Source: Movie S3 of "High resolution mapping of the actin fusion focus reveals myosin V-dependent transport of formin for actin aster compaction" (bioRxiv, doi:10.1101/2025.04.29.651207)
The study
The authors film mating fission yeast (Schizosaccharomyces pombe) and map where proteins sit over time at the site where two partner cells fuse. They also test what the myosin V motor Myo52 does there.

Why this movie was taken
It tests secretory vesicles in cells where Myo52 can be degraded on demand. h+ cells carry myo52-AID-mScarlet-I (auxin-inducible degron) and express GFP-Ypt3, a Rab GTPase marking secretory vesicles. They are mixed with h- wild-type cells expressing cytosolic mRaspberry, without GFP-Ypt3. Cells were starved for 5 h with 100 nM 5-adamantyl-IAA, which triggers degradation of the tagged Myo52. mRaspberry can pass into the partner once a fusion pore opens, so it is used to time fusion. Panels are unlabelled; apparently left, red channel (mRaspberry); middle, GFP-Ypt3; right, merge (magenta red channel, green GFP-Ypt3). Widefield DeltaVision microscope, probably one frame every 3 min; printed clock 0 to 90 min from start of imaging. Scale bar 1 µm.

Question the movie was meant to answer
Where is GFP-Ypt3 in the h+ cells before and after cell fusion, and does its distribution change?

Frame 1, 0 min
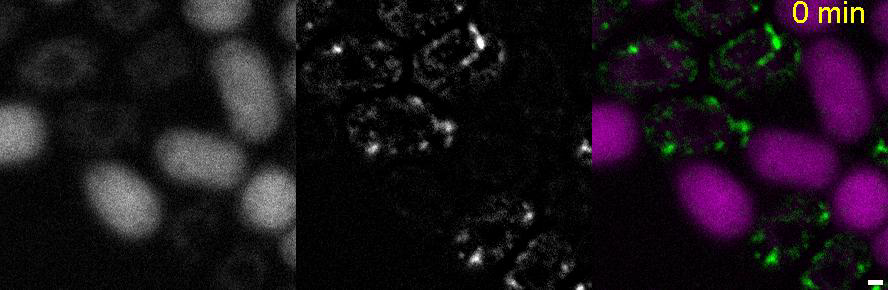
Two starved fission yeast cells of opposite mating type must dissolve the walls between them without bursting, then merge their membranes. In wild-type mating, the formin Fus1 nucleates an actin aster, the fusion focus, at each cell's contact tip. Myo52 walks along these cables, carrying secretory vesicles that release wall-digesting enzymes locally. Ypt3, a Rab GTPase on post-Golgi vesicles and also on Golgi/endosomal membranes, reports where that cargo sits. Here the h+ cells should have lost most of their Myo52, so the movie asks whether vesicles still gather at the contact site, and what becomes of them after fusion.

At the start, the pair near the centre appears unfused: the h- partner is filled with mRaspberry, while the h+ cell shows only a dim signal, probably autofluorescence or residual Myo52-mScarlet, so no pore has opened. GFP-Ypt3 is already enriched in a few clustered spots at the h+ tip facing this partner, so the cell is polarized toward it. Yet comparable spots lie along its sides and far end, more dispersed than the single tight focus expected with Myo52. Vesicles may reach the tip by diffusion and capture, or by leftover motor. Neighbouring h+ cells likewise carry scattered puncta, one with a bright elongated Ypt3 structure of uncertain identity.

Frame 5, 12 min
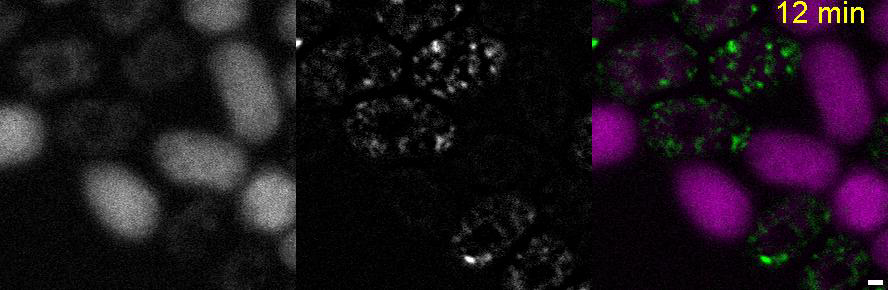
The pair is still unfused: mRaspberry stays confined to the h- partner, so any wall digestion has not yet opened a detectable pore. Meanwhile the h+ cell keeps returning Ypt3 membranes to its contact side but does not hold them in one focus. The initial tip cluster thins to a faint arc by 3 min, while brighter spots sit deeper in the cell. A short band then builds along the contact-facing cortex, clearest at 9 min, and by 12 min it is a clump toward one side of that tip. Spots elsewhere rearrange completely between frames, and a smaller patch appears at the far end at 9 min.

This fits a polarized tip that captures vesicles, perhaps through exocyst tethering, with too little Myo52 to concentrate them at the actin aster. Movement out of the focal plane could add to the flicker. The neighbour's elongated Ypt3 structure had broken up by 3 min, so it was a transient arrangement, perhaps clustered vesicles or endosomes, rather than a stable compartment.

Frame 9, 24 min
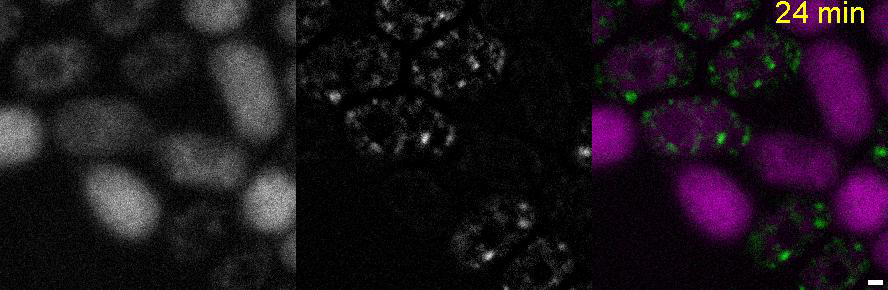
The pair has fused: a pore opened, probably between 18 and 21 min, and cytoplasm is now passing between the partners. mRaspberry faintly fills the h+ cell at 21 min and clearly by 24 min, while the h- donor loses about a third of its signal and unfused h- neighbours stay bright, which argues against bleaching. Exchange of this soluble protein is therefore quick. The halves still differ in brightness, but cell thickness and focus contribute, so this alone does not show a restrictive pore.

Depleting Myo52 in the h+ cell did not prevent wall breach in this pair. Before fusion, Ypt3 membranes stayed intermittent at the contact: a compact clump at 15 min, only weak spots at 18 min while brighter ones lay toward the opposite end. Scattered release or residual motor may have delivered enough wall-digesting enzymes; in dividing cells lacking Myo52, vesicles are thought to arrive by random walk (PMC4833314). The wild-type h- partner, whose vesicles are unlabelled, could also have digested wall from its side.

As the pore opens, Ypt3 forms a short band along the contact-facing cortex, with a brighter spot deeper inside at 24 min. Similar bands came and went earlier, so this is not yet a fusion-specific response. No clear GFP-Ypt3 has appeared in the h- half, perhaps because membrane-bound Ypt3 crosses a small pore less readily than soluble mRaspberry.

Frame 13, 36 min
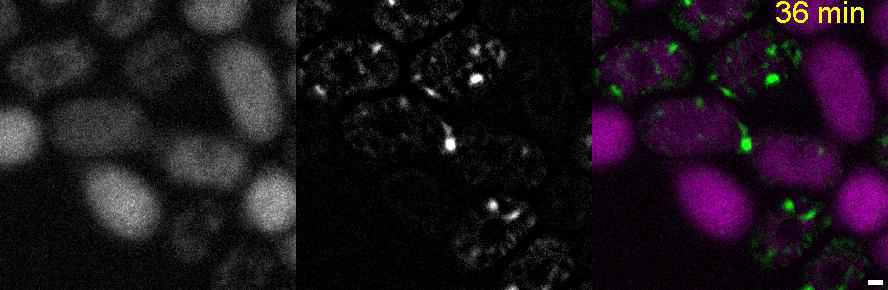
Ypt3 membranes are now converging on the fusion site and staying there, which they did not do before the pore opened. At 27 min the h+ half carries a large contact-site clump, but similar clumps lie at its far end and along one side. The distant ones then fade or disperse, while the contact site stays occupied in every frame: paired spots at 30 and 33 min, then by 36 min one intense focus at the neck with a short tail along the cortex, in an otherwise depleted h+ half.

A likely cause is rescue by the partner: untagged Myo52 entering from the wild-type h- half cannot be degraded through the degron, so it could carry vesicles along actin cables to the neck. Reorganized actin or better tethering could also contribute. Unfused neighbours still form bright clumps, but none is held as steadily.

mRaspberry has stopped shifting: its level in each half hardly changes from 27 to 36 min, so soluble exchange was largely over within about 9 min of pore opening. GFP-Ypt3 follows later. The h- half begins to brighten at 30 min and holds distinct Ypt3 spots at 33 min, when its mean signal is more than three times that at 27 min. Ypt3 membranes are therefore crossing the neck, several minutes behind the soluble marker.

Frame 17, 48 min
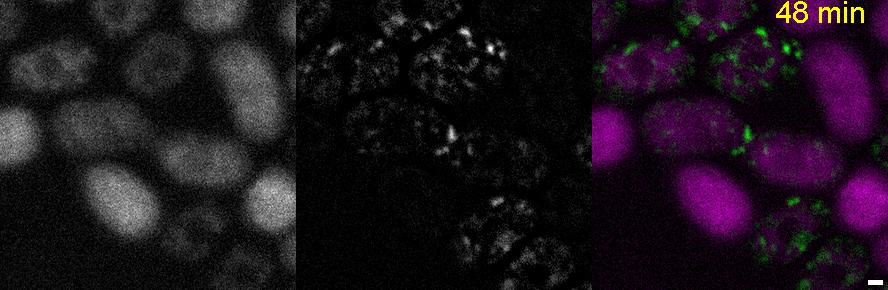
The fused pair continues to hold Ypt3 membranes at the neck, now for over 20 min since they first gathered there, so the post-fusion focus is stable rather than a lucky gathering. It stays compact at 39 min, stretches along the contact cortex at 42 to 45 min, and by 48 min is about half as strong and split into a short streak with small spots around it. The brightest spots of some unfused h+ neighbours are also dimmer at 48 min, but their mean Ypt3 signal barely changes, so defocus or bleaching can explain only part of the loss.

A second cluster in the h+ half, near the neck at 45 min, could be cargo heading there, though direction cannot be read at this interval. Continued delivery, probably by partner-derived Myo52, may supply membrane and wall-remodelling enzymes to widen the neck. Unfused h+ neighbours form equally bright clumps that mostly change site between frames; one neighbour keeps a clump on the flank facing the h- half at 45 and 48 min, shifting by about 1 µm.

Outside the neck, mean Ypt3 is now about equal in the two halves, so the labelled membranes are shared through the zygote. mRaspberry remains somewhat higher in the h- half, but this difference has been static since 27 min. It is better explained by cell thickness, focus or a retained fraction than by continued slow exchange.

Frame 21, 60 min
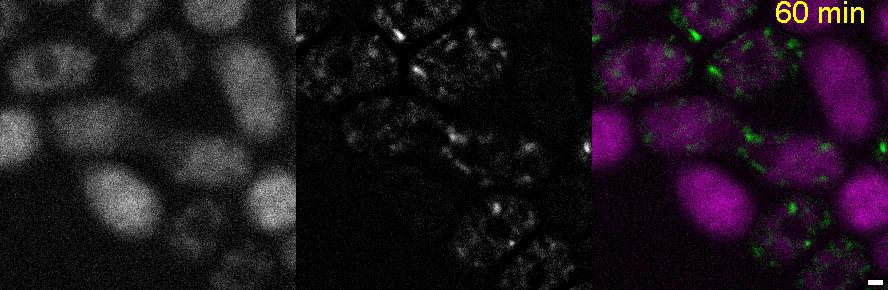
The fused pair is redistributing its Ypt3 membranes from one compact focus to the rim of the neck. The signal splits into several spots across the neck at 51 min. By 54 and 57 min it forms two patches about 1.1 µm apart flanking a gap, and by 60 min the patches extend into streaks along the h- side cortex. A ring or collar around an open neck, cut by the focal plane, would look like this. Vesicles may be fusing at the pore's edges, adding membrane and wall enzymes there.

At the same time a Ypt3-free area in each half leaves the middle of its cell and approaches the neck. The one in the h- half shifts from about 3.3 to 1.5 µm from the neck between 48 and 54 min, and the one in the h+ half starts toward it by 57 min. Comparable areas in unfused neighbours stay put. These are probably the two nuclei coming together before nuclear fusion, although no nuclear marker confirms it. Their arrival may also help push Ypt3 from the centre of the neck to its edges.

Brighter Ypt3 spots reach the far end of the h- half at 51 and 54 min, and spots are widespread there at 60 min. The neck stays occupied throughout, below its 45 min strength. Unfused h+ neighbours still gather bright clumps at shifting sites, one facing an h- cell at 57 min but largely dispersed by 60 min.

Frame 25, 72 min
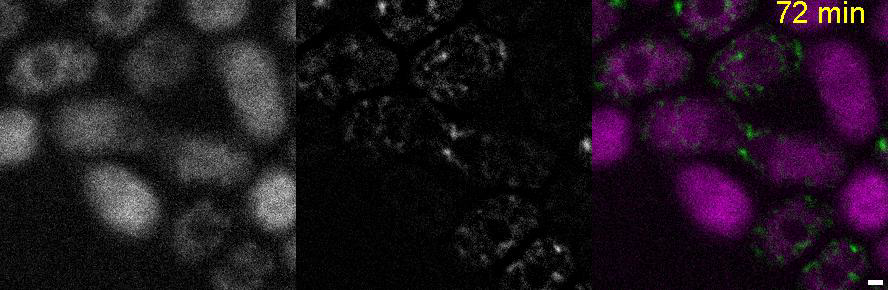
The fused pair keeps its Ypt3 membranes at the neck, now for about 45 min since they first gathered there, though their arrangement keeps changing. Two patches flank a gap at 63 min, a thin arc curves across the neck around the h- tip at 66 min, one side dominates at 69 min, and by 72 min two patches return, each with a streak along the h- cortex. The recurring pair fits a collar around the opening. The 66 min arc could be that collar caught at another depth, or vesicles lining the h- tip, so the ring remains an inference. The patches sit slightly farther apart, from about 1.2 µm at 60 to 66 min to about 1.4 µm at 72 min, which fits modest neck widening.

The Ypt3-free areas, probably nuclei, now lie on either side of the neck, each about 1.5 µm from it, and stay there through 72 min without visibly merging.

The h+ half now looks almost as bright in the mRaspberry channel as the h- half, but this is not late mixing: the h- half no longer dims, and unfused h+ cells brighten by a similar amount. The h+ half still forms brief clumps away from the neck at 66 and 69 min, so recruitment is not exclusive. Unfused h+ neighbours make brighter clumps without holding a steady focus, again linking lasting retention to fusion, probably through Myo52 supplied by the partner.

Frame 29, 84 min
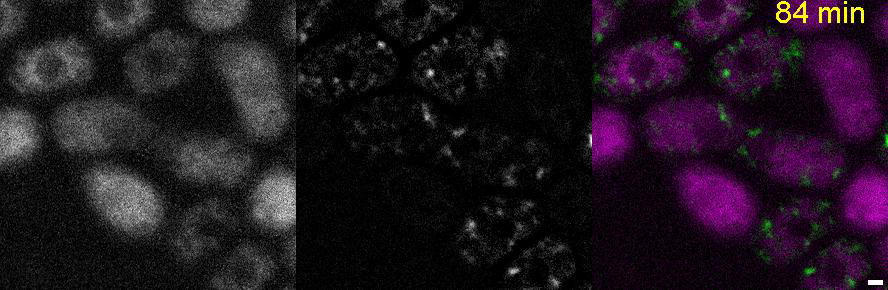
The fused pair keeps recruiting Ypt3 membranes to the neck, now about an hour after the pore first showed, but delivery is becoming less confined to the opening. Two spots lie mainly along one shoulder at 75 min, patches flank the gap again at 78 min, and one edge dominates at 81 min. By 84 min the neck patches are weaker, and elongated patches also lie on the adjoining h+ and h- cortex. Vesicles may be supplying membrane and wall enzymes to the shoulders as well as the pore edge, though a single frame cannot establish a lasting shift. Spots recur at the far end of the h- half, so Ypt3 still serves the whole zygote. In wild-type zygotes, Myo52 likewise disperses from the fusion site after fertilization (PMC7815208).

The Ypt3-free areas that are probably the nuclei still flank the neck at 75 and 78 min. The h- one stays beside it to 84 min, while the h+ one becomes less distinct from 81 min. This could mean movement out of focus or early nuclear fusion, and without a nuclear marker the two cannot be told apart.

One unfused h+ neighbour keeps a clump near its end facing an h- cell from 75 to 81 min, wandering by about 1.5 µm, and diffuse by 84 min. Without fusion such clumps can last several minutes, but not as long or as steadily as at the neck.

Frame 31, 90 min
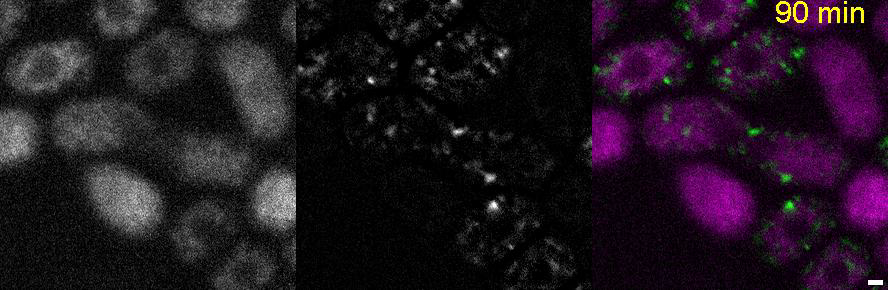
The zygote still sends Ypt3 membranes to the neck almost 70 minutes after the pore first showed, but it no longer concentrates them only there. At 87 min two spots line one edge of the opening, with weaker streaks opposite. By 90 min one edge holds a compact bright spot while the other is faint. A comparably bright patch now sits on the side cortex of the h- half, and spots are scattered through the h+ half, supporting the looser delivery suggested at 84 min.

That side patch faces a bright clump in an unfused h+ neighbour. The pairing could be chance or local pheromone response; one frame shows neither lasting contact nor a second fusion. The neighbour's clump was absent there at 87 min.

Across the movie, then, this pair changed from scattered, intermittent Ypt3 clusters to persistent, though not exclusive, enrichment at the fusion neck. Partner-supplied Myo52 remains the likeliest cause, but the motor itself was not followed here.

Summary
Mating fission yeast digest the walls between partners locally and then merge. In wild-type pairs, Myo52 carries secretory vesicles along actin to the contact site. Here the h+ cell should lack most Myo52. At 0–18 min its Ypt3 membranes reached the contact tip only intermittently, while other clusters formed along its sides and far end. Enough wall was still removed, perhaps by scattered release, residual motor, or digestion from the wild-type side. mRaspberry was faint in the h+ half at 21 min and clear by 24 min, so a pore opened at about 18–21 min; transfer was essentially complete by 27 min.

From 27 min Ypt3 occupied the fusion site in every frame, forming an intense focus at 36 min that weakened by about half at 48 min. From about 51 min it often split into patches flanking a gap, about 1.1 µm apart at first and 1.4–1.5 µm late. Ypt3 entered the h- half from 30–33 min and was about equal in both halves by 48 min. Between about 48 and 63 min, two Ypt3-free areas, probably nuclei, moved from mid-cell to either side of the neck. From 84 min enrichment loosened, with patches on adjoining cortex and, at 90 min, on the side of the h- half.

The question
Yes, the distribution changed in the one pair that fused. Before fusion, GFP-Ypt3 was scattered through the h+ cell, with unstable contact-site clusters (0, 12 and 18 min): the contact-facing cortex held on average about a quarter of cortical Ypt3, little more than the fifth expected if spread evenly. After fusion it became persistently, though not exclusively, enriched at the neck, at 50–60% from 36 to 48 min, still present but weaker and more dispersed at 84–90 min. Retention followed the pore by several minutes: at 24 min Ypt3 was still scattered. An unfused h+ neighbour repeatedly sent Ypt3 to its end facing an h- cell, but never concentrated it as strongly or as steadily, so elapsed time alone is an unlikely cause.

The movie answers the localization question clearly for this pair, but only partly in general: it is one event, without an undepleted control. Rescue by partner Myo52 is likely but not shown. Recovery of the tagged motor cannot be judged: unfused h+ cells brighten in the red channel, but background noise grows about 2.5-fold too, so much of this is probably display rescaling.

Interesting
1. Soluble mRaspberry finishes moving by 27 min, whereas Ypt3 appears in the h- half only from 30–33 min, together with the neck focus. Confidence in the order is high, in the cause low. Ypt3 membranes may need a wider pore or motor transport after Myo52 enters. Follow tagged partner Myo52 with GFP-Ypt3 at shorter intervals, and cross two degron-tagged partners: rescue should fail while mRaspberry still crosses.

2. The neck focus splits into two patches as the presumed nuclei reach the neck. The patches may be a collar around a widening pore, or Ypt3 pushed aside by the nuclei. Confidence is fairly high for the movement, moderate for nuclear identity, low for the cause. Add a nuclear marker and take z-stacks; blocking microtubules after fusion should leave the patches unchanged if they mark the pore rim.

3. At 90 min the zygote's h- side has a Ypt3 patch facing a clump in an unfused h+ neighbour. That neighbour had also formed clumps on the same flank several times between 36 and 66 min. This could be residual pheromone-guided polarity, or chance; confidence is low. Image longer, adding active Cdc42 and Fus1 markers, and count such pairings against random cortical positions.

